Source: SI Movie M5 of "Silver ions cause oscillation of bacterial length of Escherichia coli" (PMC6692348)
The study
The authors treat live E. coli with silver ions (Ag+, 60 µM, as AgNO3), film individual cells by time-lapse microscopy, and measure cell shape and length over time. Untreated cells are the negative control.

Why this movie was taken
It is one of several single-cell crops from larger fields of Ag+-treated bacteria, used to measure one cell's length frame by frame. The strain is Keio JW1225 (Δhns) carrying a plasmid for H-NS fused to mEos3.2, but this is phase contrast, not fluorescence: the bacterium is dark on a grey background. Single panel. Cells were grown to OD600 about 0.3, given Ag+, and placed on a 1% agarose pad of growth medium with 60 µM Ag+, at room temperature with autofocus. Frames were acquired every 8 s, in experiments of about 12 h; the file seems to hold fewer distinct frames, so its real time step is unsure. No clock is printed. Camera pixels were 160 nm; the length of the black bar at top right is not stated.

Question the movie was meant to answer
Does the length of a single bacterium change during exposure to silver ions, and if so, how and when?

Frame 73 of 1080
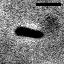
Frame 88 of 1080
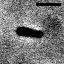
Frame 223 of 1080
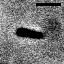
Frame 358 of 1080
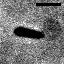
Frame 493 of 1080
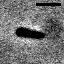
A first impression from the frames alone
The silver-treated cell repeatedly lengthens and shortens by up to 11-12% with no net growth. Frames: the rod is short near frames 88-124, longer near 185, short again at 223, longest at about 277-431, shorter by 524-585, longer near 677-708, short at 801 and 893-898, and close to its starting length at the end. Each state is seen in several contact-sheet frames. The swings have no regular period, and the rod stays dense and unconstricted. Simple arrest would give a flat trace, ordinary growth a rising one, and simple leakage a one-way shrinkage; this cell does none of these. The earlier notes report other treated cells changing out of step, which argues against a shared focus, lamp or pad change. Inference: net wall expansion has stopped while a cell-specific variable, perhaps turgor set by solute leak and recovery, stretches and relaxes the existing wall. Turgor is not measured.

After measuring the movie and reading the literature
Silver-treated bacterium lengthens and shortens without growing
A single E. coli cell exposed to silver ions lengthens and shortens repeatedly by about a tenth over 12 hours, as the source paper reports and plots for this very cell; I add that apparent width follows length in 11 of 12 cells of the same field, which suggests swelling but does not prove it.

The boldest claim I keep is limited: in one field of silver-treated E. coli, apparent width follows length in 11 of 12 tracked cells. True swelling and its cause are untested. No fixed cells or beads were filmed, no turgor or ion signal exists, and I could not measure a second silver experiment: M4 and M5 are crops of M1, and my attempt on M12 failed.

The observation itself is confirmed. This cell starts at 28.5 px, dips to 27.75 near frame 105, reaches 31.45 near 320, falls to about 29 by 524-585, touches 27.6 near 950 and ends at 28.9. The swing is 13.5%, or 0.62 um, against an error of 0.09 px, and the parent field movie gives the same curve (r=0.97).

It is not new. It is the source paper's headline, and Fig 1B plots this very cell. The paper also reports the lack of period and synchrony and shows untreated growth.

The first reader proposed that turgor stretches and relaxes the wall of an arrested cell. One consequence can be tested: width should follow length. It does in M5 (r=0.89; 0.84 detrended) and in 11 of 12 M1 cells. After detrending, 10 of 12 exceed a shifted-time null; one falls short (p 0.10) and one, collapsing to a ghost, is negative. Holding halo constant leaves the correlations positive in the 11; the dirt particle shows none (-0.09). The single untreated cell measured thins as it elongates. Published osmotic work shows length and radius falling together with water loss and wall strain near 10%.

Evidence against a purely mechanical reading: halo drops (r -0.80) and edges broaden slightly (0.42; right pole 0.61) when the cell is long, core darkness varies inconsistently, and this cell's width correlation is only 0.45 in M1 after detrending. Simulated blur, however, shortens the outline, moves length and width about equally, and nearly doubles edge width (0.93 to 1.75 px), whereas the real edge stayed at 0.88-1.00 px. Phase-contrast defocus is not Gaussian, so this is not final. Neighbours are mostly out of step (median r 0.10), although this cell shares some variation with their mean (0.57).

The authors' damage-removal model also makes oscillating curves and may act upstream; it makes no prediction for width.

The nearest paper is the source itself. Only the width covariation and the swelling reading are left. A membrane dye with a cytoplasmic marker, beside fixed cells, would decide.

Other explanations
1. Focus change or cell tilt (about 15%). For: the halo and edge correlations above; only autofocus; no beads. Against: blur of sigma 1.5 px SHORTENED the outline by 0.95 px, narrowed it by 0.8 px and widened the side edge from 0.93 to 1.75 px, while the real edge stayed 0.88-1.00 px through a 3.85 px change in length and 0.75 px in width. Gaussian blur is not phase-contrast defocus. Cells are out of step (median pair r 0.10), though the M5 cell correlates 0.57 with the mean of the others, whose sd is only 0.9%. Tilt needs about 28 degrees and should not change width (inference).
2. Dry-mass or refractive-index change moving the apparent edge (about 10%). It could move length and width together and alter the halo; not excluded.
3. Wall growth alternating with damage, as in the authors' model, where length is taken as proportional to P minus D (about 15%). Its simulated curves oscillate, but it says nothing of width, and added wall alone cannot explain shortening by up to 1.07%/min in M4. It may also be upstream of swelling rather than an alternative.
4. Lamp or display drift (about 5%). Background falls early from 140 to about 120, but r with length is -0.09 and thresholds were scaled to it.

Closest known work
PMC6692348 (opened; source) is nearest: same cell, same length swings, same lack of period and synchrony. What is left as new is only that apparent width follows length, plus the swelling reading.
PMC3325977 (opened, passages): reversible fall of E. coli length and radius after hyperosmotic shock; imposed from outside, one cycle, no silver.
PMC8418109 (opened, passages): 9.6% wall length strain relative to plasmolysed cells; no oscillation, no silver.
PMC8372035 (opened, passages): turgor in beta-lactam lysis; no silver.
PMC11928028 (opened, passages): membrane-potential oscillations in E. coli biofilms under light; no cell-size swings in the passages read.
Other papers in checks were seen as titles and openings only.

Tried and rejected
Fixed-intensity thresholds 70 and 90: broke on single frames. Dirt particle as a focus reference: it sits at the same camera position in M1 and M3, so is probably in the optics and serves only as a noise floor. Reversal counts of 4%: the particle scores as high as the cell. Core darkness as a dilution test: sign differs between cells. Tracking in M3: fails when cells divide. M12 lengths: axis lines missed the touching cells, so neither lengths nor synchrony are used.

